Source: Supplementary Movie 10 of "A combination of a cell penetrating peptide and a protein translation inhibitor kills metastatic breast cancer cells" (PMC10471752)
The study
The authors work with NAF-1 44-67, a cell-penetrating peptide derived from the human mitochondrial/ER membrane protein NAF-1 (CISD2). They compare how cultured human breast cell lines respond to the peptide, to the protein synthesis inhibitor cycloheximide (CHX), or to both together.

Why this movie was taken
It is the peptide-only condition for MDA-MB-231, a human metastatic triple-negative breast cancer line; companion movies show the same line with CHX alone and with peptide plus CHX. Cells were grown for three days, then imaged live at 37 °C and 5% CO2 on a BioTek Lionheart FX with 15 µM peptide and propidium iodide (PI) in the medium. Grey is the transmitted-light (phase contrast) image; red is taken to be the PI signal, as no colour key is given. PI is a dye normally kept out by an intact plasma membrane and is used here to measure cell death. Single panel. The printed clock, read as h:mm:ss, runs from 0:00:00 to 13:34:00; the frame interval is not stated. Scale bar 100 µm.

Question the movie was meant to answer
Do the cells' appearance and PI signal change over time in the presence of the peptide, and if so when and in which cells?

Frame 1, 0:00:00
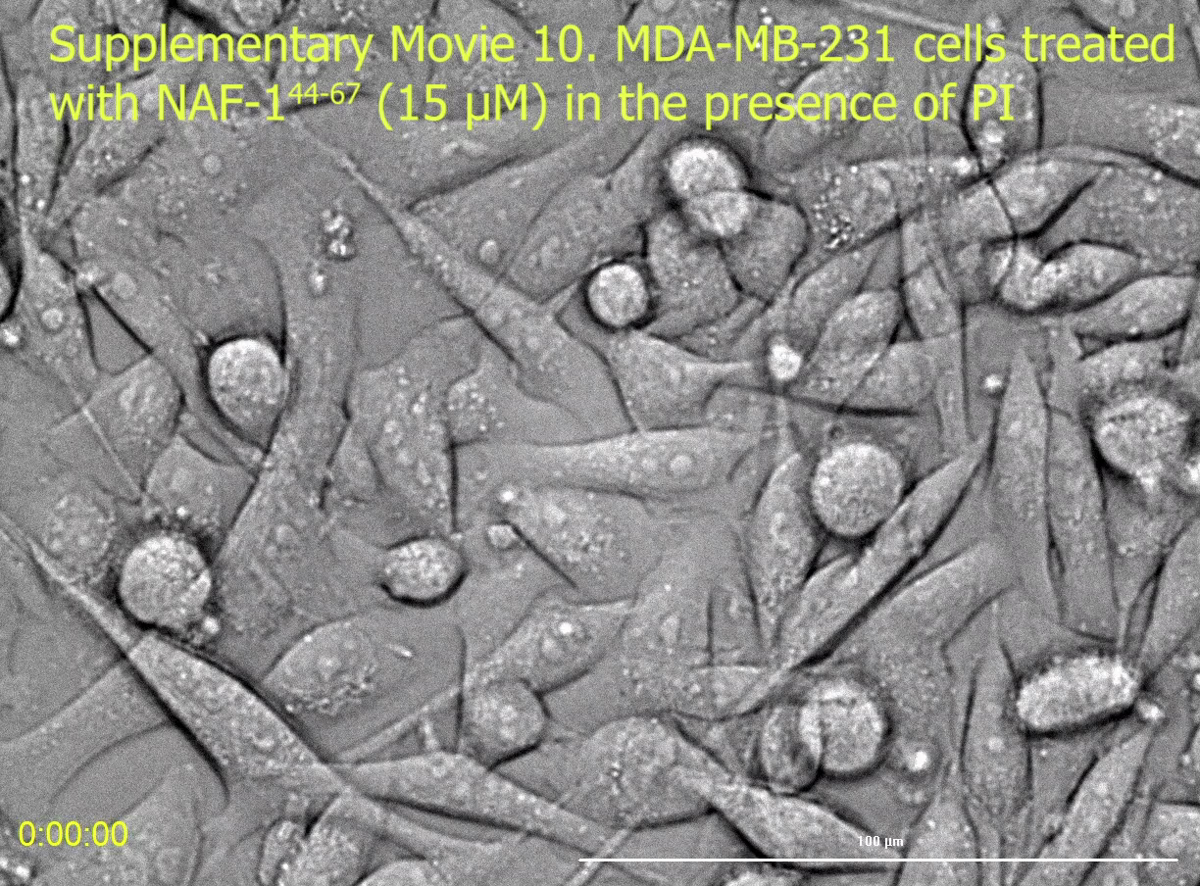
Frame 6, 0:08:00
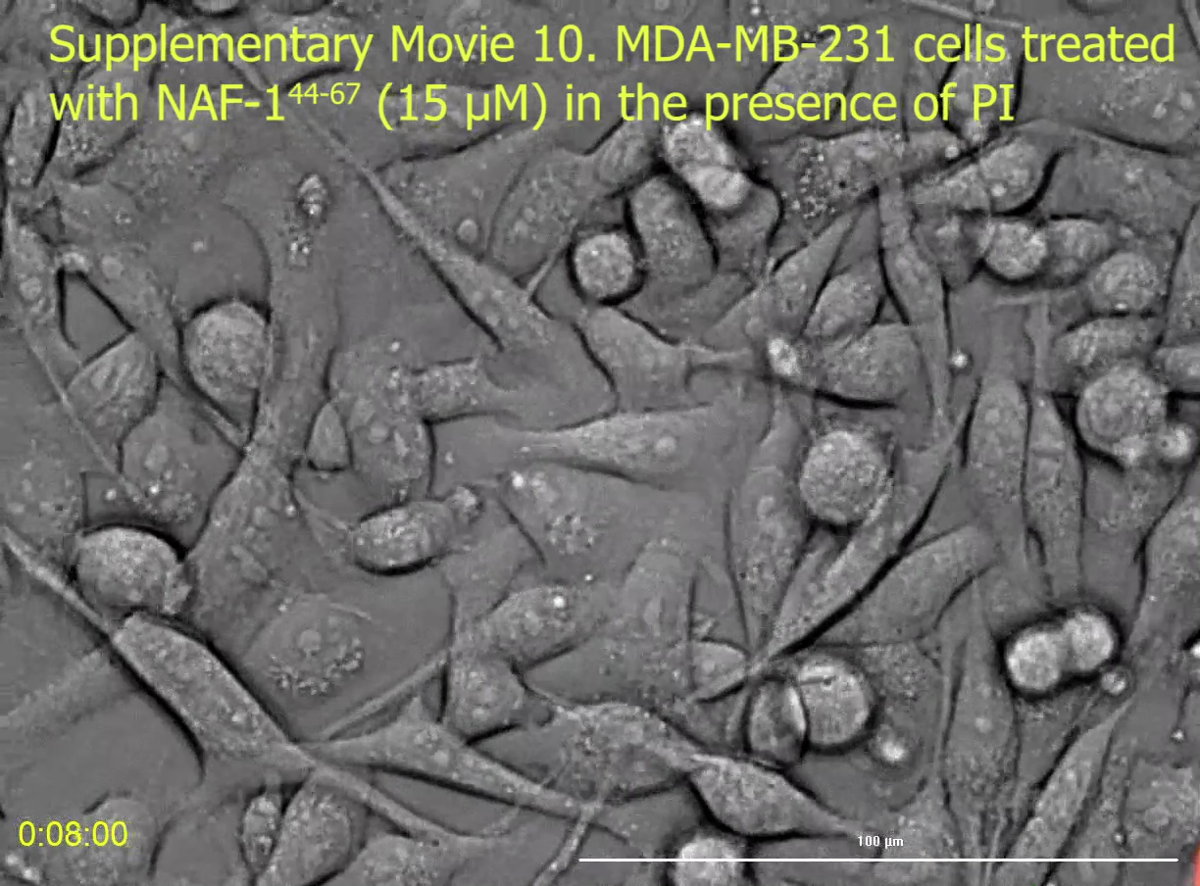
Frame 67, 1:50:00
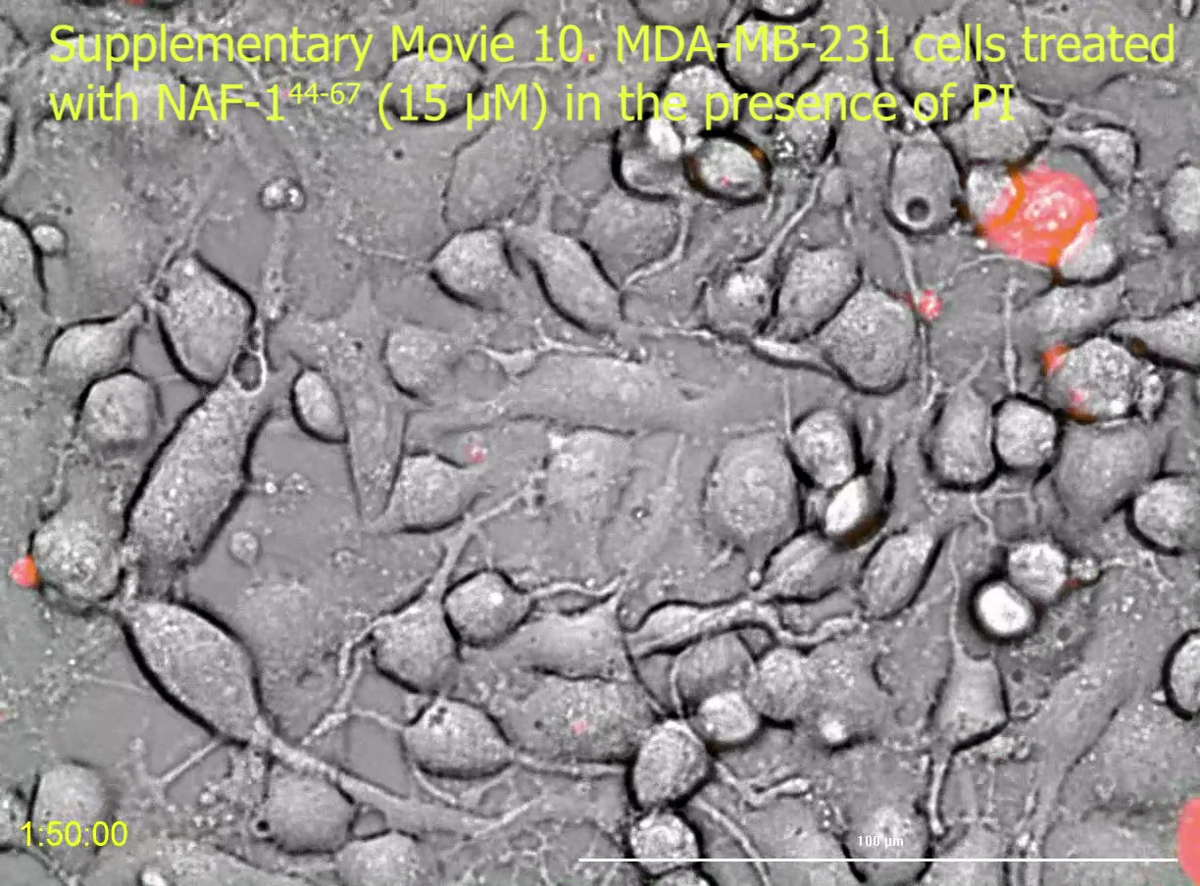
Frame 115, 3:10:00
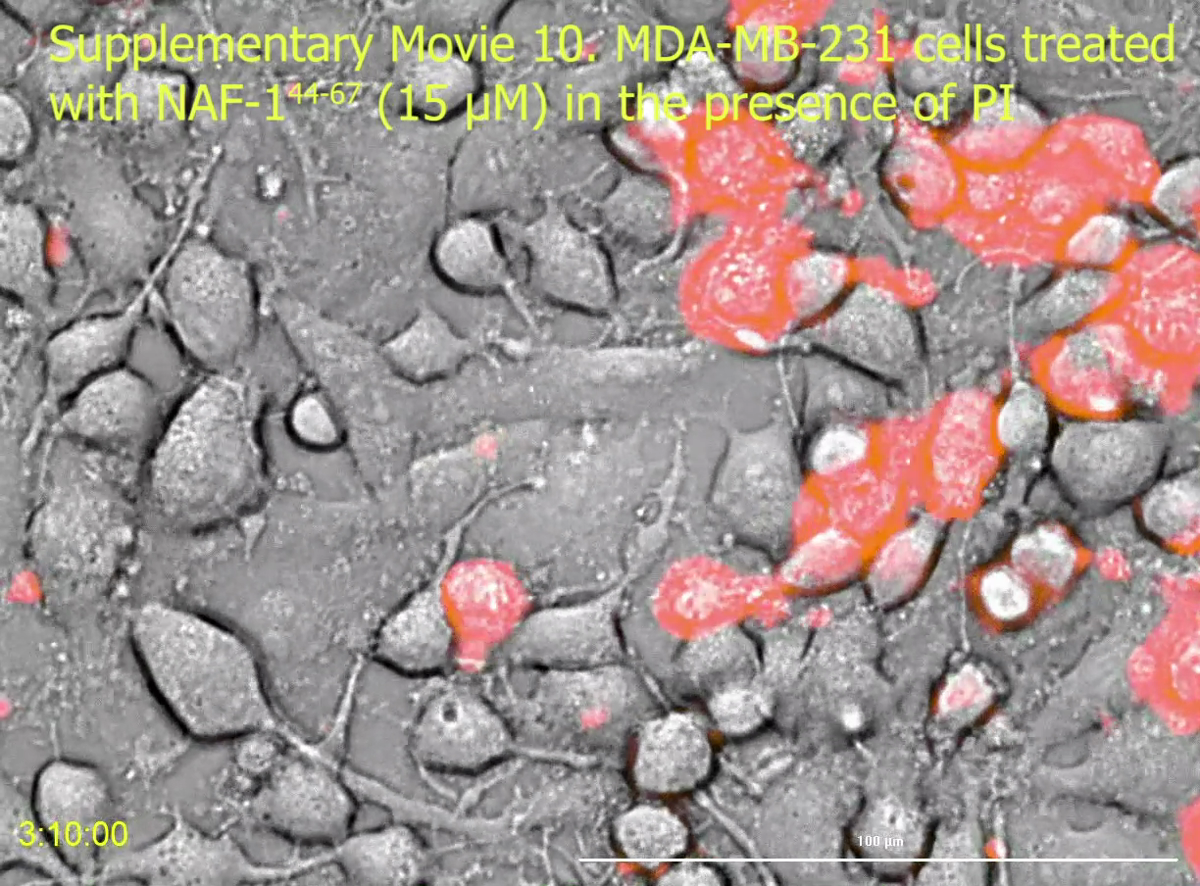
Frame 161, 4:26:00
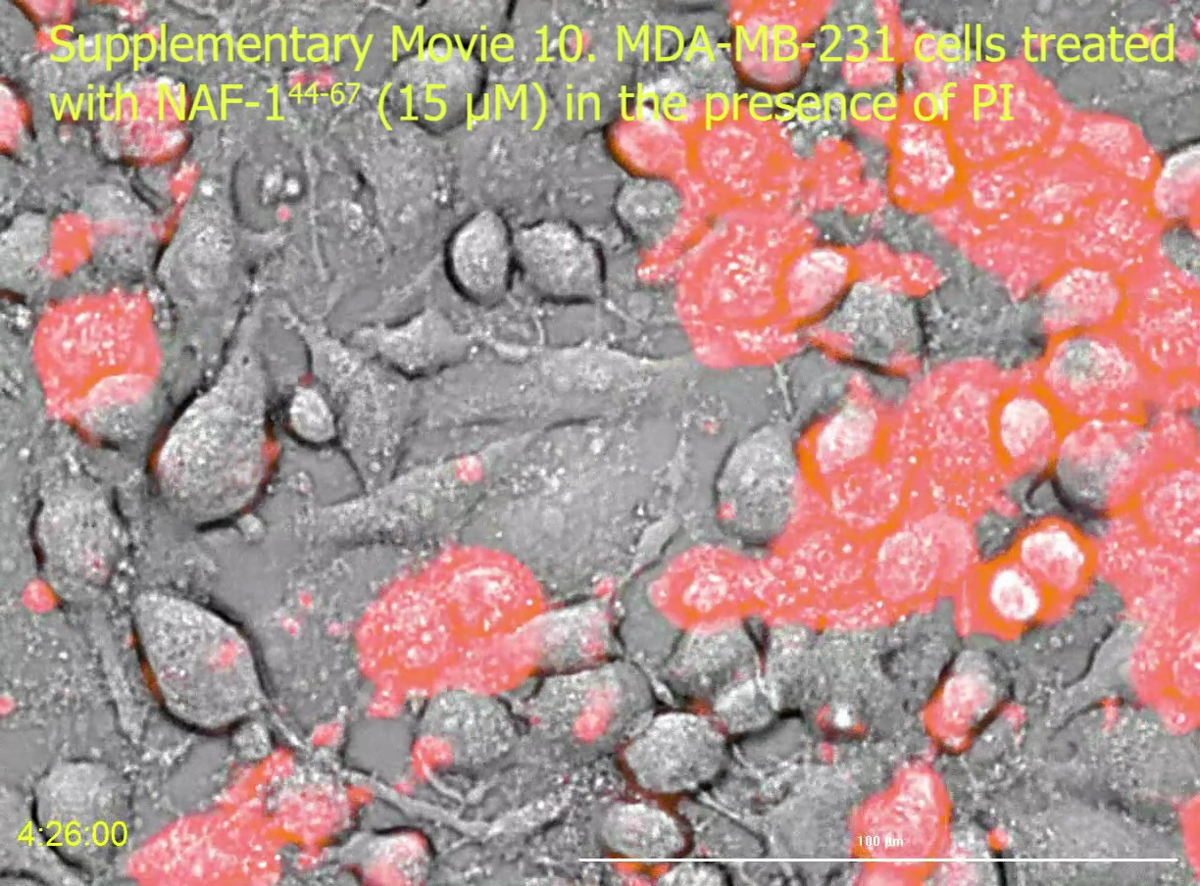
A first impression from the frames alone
Central holdouts flatten while most neighbours contract. Seen: as most cells become compact tethered bodies (frames 14-67), the central elongated cell keeps its spread form. By about frames 84-126 the central cells look broader and fainter, and at least one central flat cell still lacks clear PI filling at frame 489. The early response may therefore be two-way, contraction or flattening, with flattening linked to later resistance. Inference: survivors may differ in peptide uptake, adhesion or contractility, or may spread into space their neighbours vacate. It is not a strict rule: a central spindle-shaped cell rounds up later and other flat cells die.

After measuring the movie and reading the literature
Flattening cancer cells die later in peptide
In one movie of 45 scored breast cancer cells dying in a cell-penetrating peptide, a few spread flat while most pulled in; the 11 flat cells took up the death dye later on average, but most of them still died and a second movie with an added drug did not show the link.

Most MDA-MB-231 cells in this field answer the peptide by pulling in their edges and becoming thick, tethered bodies. A few do the opposite. After removing stage drift, the central elongated cell's mid-body width rises from 70 to 85 px, about 11.7 to 14.2 um, over frames 20-80, then narrows. Its bright body fades gradually while the field median is steady, and contrast around most compact cells rises in the same period, so this is not general defocus. Two compact neighbours also spread by frame 98, then contract and turn red later. The flat cell that still lacks dye at the end was flat from the start; its contrast did not fall.

The tests that would settle the link with delay are missing or unfavourable. There is no second peptide-only movie of this line. In the peptide-plus-CHX movie, shape did not predict dye entry (39 cells, rho 0.09), and 10 of 19 flat against 8 of 20 compact cells were red by frame 61. CHX may change the relation, so it is not a clean repeat.

Within the main movie, 45 cells were scored. A fall in contrast from frame 21 to 98 goes with later PI onset (rho -0.37), little changed by position; a spatial block bootstrap gives -0.52 to -0.06, but the interval for frame-98 contrast alone includes zero. Median onset was frame 325 in 11 flat cells and 174 in 34 compact ones. Cells were chosen by hand after the outcome had been seen.

Flattening is not resistance here: 9 of 11 flat cells filled, and 5 of 34 compact cells did not. Of the 12 cells whose contrast fell, 9 filled.

The best account, an inference, is that spread form marks a late response in this field and that some cells move onto ground neighbours vacate. Chance or position is a close rival. Protection from peptide entry is untested. Thin cells can show PI clearly, which argues against a detection artefact.

The parts of the paper read plot population PI and explain a different line's resistance by vesicles and protrusions; Fig. 1, whose caption describes population PI, could not be opened within the allowance. No paper found links shape to peptide killing; shape diversity in this line is reported (PMC8833404, abstract only). The deciding test is blind tracking in replicate peptide-only fields with labelled peptide.

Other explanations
1. Position or chance in one field: neighbours die together and the centre is a late patch. For: block interval for frame-98 contrast includes zero; outside the centre p=0.056; Movie 12 null (0 of 1). Against: partial correlations given position barely change; block interval for change excludes zero. About 37%.
2. Protective two-way response (flattening lowers peptide entry). For: change in contrast goes with onset. Against: 9 of 11 flat cells and 9 of 12 cells with falling contrast filled; B never flattened; Movie 12 null, although CHX could remove such protection. Uptake not measured. About 10%.
3. Detection: thin cells give weaker PI and cross the display threshold late. Against: thin flat cell I is clearly red by frame 182 and flat Movie 12 cells by frames 23-31. The raw PI channel was not available. About 5%.
4. Focus or contrast change only. Against: A's edges move, and cells change in opposite directions in the same frames. About 3%.

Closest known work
Nearest paper opened: PMC10471752 (source). Same cells, peptide and PI; explains resistance of a different line by membrane activity. Left as new: a within-line link between early shape change and time to PI entry, in 45 cells of one field.
Not opened: PMC8833404 (abstract opening only): MDA-MB-231 cells show a wide range of stable single-cell shapes reflecting migratory, molecular and biophysical nature; no peptide or death timing in the part seen. PMC9604715 (abstract opening only): simulation of this peptide in mixed-lipid membranes, no cells.
Seven searches in all returned no paper linking spread form to delayed killing by a penetrating or lytic peptide; they match titles and abstracts only. The earlier NAF-1 44-67 paper (source ref. 15) did not appear and was not read.

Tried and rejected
Raw minimum-based edge finding on A jumped between edges; replaced with continuity-constrained tracking. Late frame-to-frame correlation as a viability test: dead areas 0.93-0.96, unstained cells 0.65-0.87, but empty background 0.81-0.82, so survival of B and A is lack of PI fill, not proven viability. Three of 48 positions dropped as vacated or not clearly a cell; four onsets set by eye from strips (one unchanged), including one moved from frame 148 to 318. Three cells first labelled flat had contracted by frames 56-98 and were relabelled; the difference weakened from p=0.001 to p=0.008. Area segmentation was not attempted because flat edges are too faint; contrast is a proxy for thickness and rim, not area. No correction for multiple tests. No calls remained after the first submission, so nothing was rerun.

